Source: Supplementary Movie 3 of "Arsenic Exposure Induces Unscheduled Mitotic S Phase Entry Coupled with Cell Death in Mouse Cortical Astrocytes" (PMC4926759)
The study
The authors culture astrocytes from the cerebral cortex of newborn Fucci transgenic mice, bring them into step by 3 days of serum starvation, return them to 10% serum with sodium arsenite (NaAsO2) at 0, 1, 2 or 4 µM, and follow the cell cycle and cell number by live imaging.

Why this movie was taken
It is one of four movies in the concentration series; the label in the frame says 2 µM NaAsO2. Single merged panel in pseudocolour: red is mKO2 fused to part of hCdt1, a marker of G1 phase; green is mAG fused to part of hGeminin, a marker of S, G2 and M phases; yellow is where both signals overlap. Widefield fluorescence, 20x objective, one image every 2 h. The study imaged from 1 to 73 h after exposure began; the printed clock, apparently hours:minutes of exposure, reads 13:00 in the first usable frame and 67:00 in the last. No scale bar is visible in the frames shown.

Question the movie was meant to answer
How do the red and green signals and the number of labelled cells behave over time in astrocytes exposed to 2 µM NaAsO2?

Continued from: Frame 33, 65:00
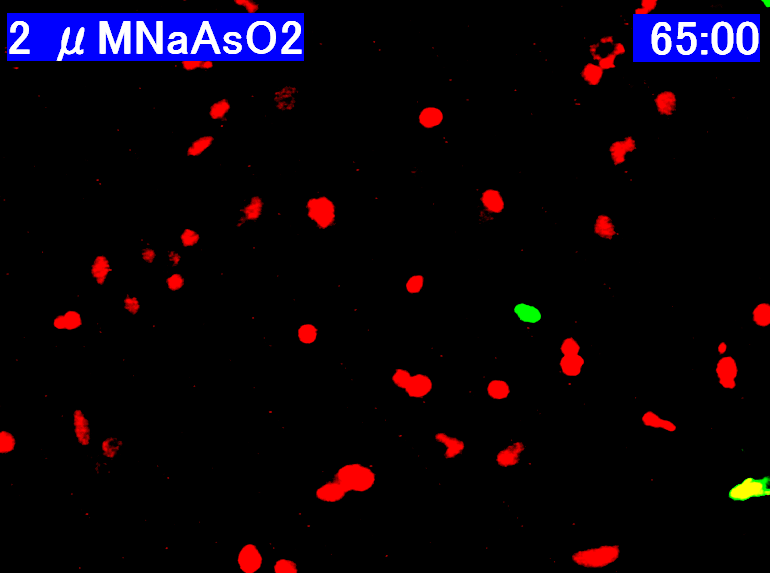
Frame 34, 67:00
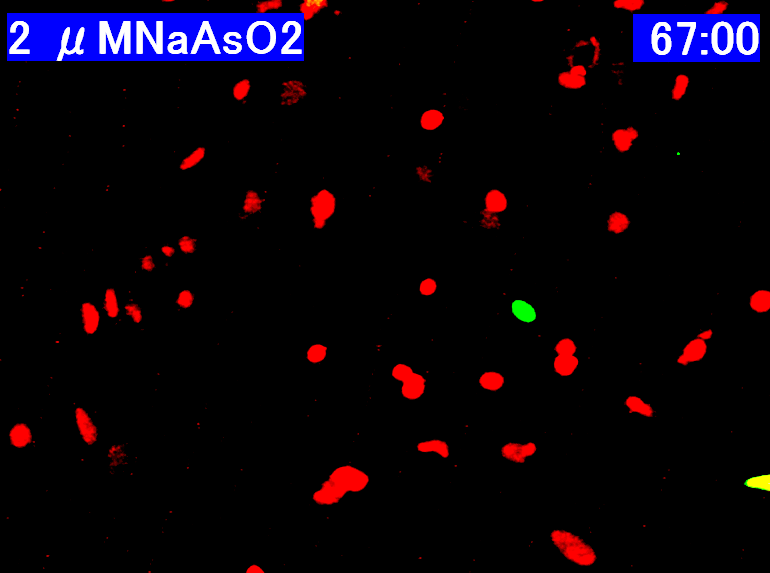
At the last usable time point, nearly all the astrocytes still carry hCdt1 alone. The cell right of centre has now held hGeminin without hCdt1 for about 12 h, as a single smooth nucleus with no sign of mitosis. The lower right-hand edge cell, now mostly out of view, keeps both probes after at least 6 h, far longer than the G1/S overlap in cells that committed, so impaired probe destruction or autofluorescence in a stressed cell is likelier. A new hCdt1-rich nucleus at the top edge shows patchy hGeminin overlap, perhaps early G1/S. The ring of hCdt1 fragments in the upper right persists and loosens, fitting a broken nucleus.

Two elongated hCdt1 nuclei at far left now lie side by side, probably brought together by migration rather than birth. Faint hCdt1 patches near the upper centre could be cells accumulating the probe. One lies near where the larger upper cell lost hGeminin, but no birth was seen.

Roughly 45 labelled bodies are visible, against about 40 at 13 h. Few probable divisions, migration and brightening weak expressers could together explain this modest rise. The untreated field counted the same way goes from about 43 to 51 over the same hours, so any shortfall at 2 µM is too small to establish from one field.

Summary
Serum-starved astrocytes wait before S phase, with APC/C-Cdh1 destroying the hGeminin probe while hCdt1 accumulates. When serum drives a cell into S phase, SCF-Skp2 destroys hCdt1 and hGeminin builds up until mitotic exit. At 13 h, nearly all of about 40 labelled nuclei carried hCdt1 alone. Cells then entered S phase a few at a time: one by 17 h, the bilobed cell by 23 h, and two neighbours, probably sisters, together between 31 and 35 h. hGeminin-positive bodies reached about ten at 43 h. Most then lost the probe between 45 and 57 h. The bilobed cell probably divided, because its two bodies lost hGeminin by 45 h and two hCdt1-positive nuclei stood there by 51 h. For the others no daughter pair could be traced, so division, exit without division, death and detachment remain open. By 59 h a single hGeminin-positive nucleus was visible. It remained at 67 h among mostly hCdt1-positive cells, and in the file's last frames it faded as one body by 71 h and was gone at 73 h.

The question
HCdt1 dominates throughout. hGeminin rises from almost nothing at 13 h to about a quarter of labelled bodies at 43 h, then falls to one nucleus by 59 h and stays low at 67 h (13:00, 31:00, 43:00, 59:00, 67:00). Labelled bodies rise modestly, from about 40 to 45, but migration, weak expressers brightening and fragments blur that gain. In the paper's untreated movie, counted the same way, hGeminin-positive bodies peak at about 8 of 33 between 33 and 37 h, are gone by 55 h, and labelled bodies go from about 43 to 51. So at 2 µM a similar fraction enters S phase, with a peak several hours later, and the count gains slightly less. At 4 µM the count instead falls, from about 51 to 28. These are single fields, so a delay at 2 µM is suggested rather than shown; replicate fields are needed.

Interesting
First, S/G2/M length varied, but mostly within the untreated range. The bilobed cell held hGeminin for about 20 h, and four untreated cells held it for about 20 to 26 h. The first positive cell appeared to hold it for about 40 h, until 53 h. This could mean slowed replication or a G2 hold in that cell. My confidence is moderate, since tracking is imperfect at 2 h intervals. EdU pulses with phospho-histone H3 and γH2AX staining, at 0 and 2 µM, would test it.

Second, some cells may leave S/G2/M without dividing. A nucleus near the lower edge lost hGeminin after 49 h and hCdt1 probably returned there, from 53 h, in one nucleus about three times the typical area. The two neighbours gained and lost hGeminin together (33 to 49 h). They arose where an hGeminin-positive nucleus stood until 11 h, hence sisters, but their own daughters were not traced. An untreated cell stayed dark for 8 to 10 h before its two daughters appeared, so absence soon after exit is weak evidence of death. Membrane labelling, faster imaging and DNA content would decide.

Third, several hCdt1-positive nuclei gained hGeminin early and lost it again by 17 h without entering S phase. No untreated nucleus did so by 17 h, while about 20 did at 4 µM, starting at 5 h. A transient, dose-related failure to destroy hGeminin, perhaps through proteasome inhibition (PMC8465394 shows arsenite inhibiting a proteasome subunit), is my best guess; autofluorescence is possible. My confidence in the pattern is good, in the cause low. Proteasome activity assays, CDK2 reporters and unlabelled controls would help.

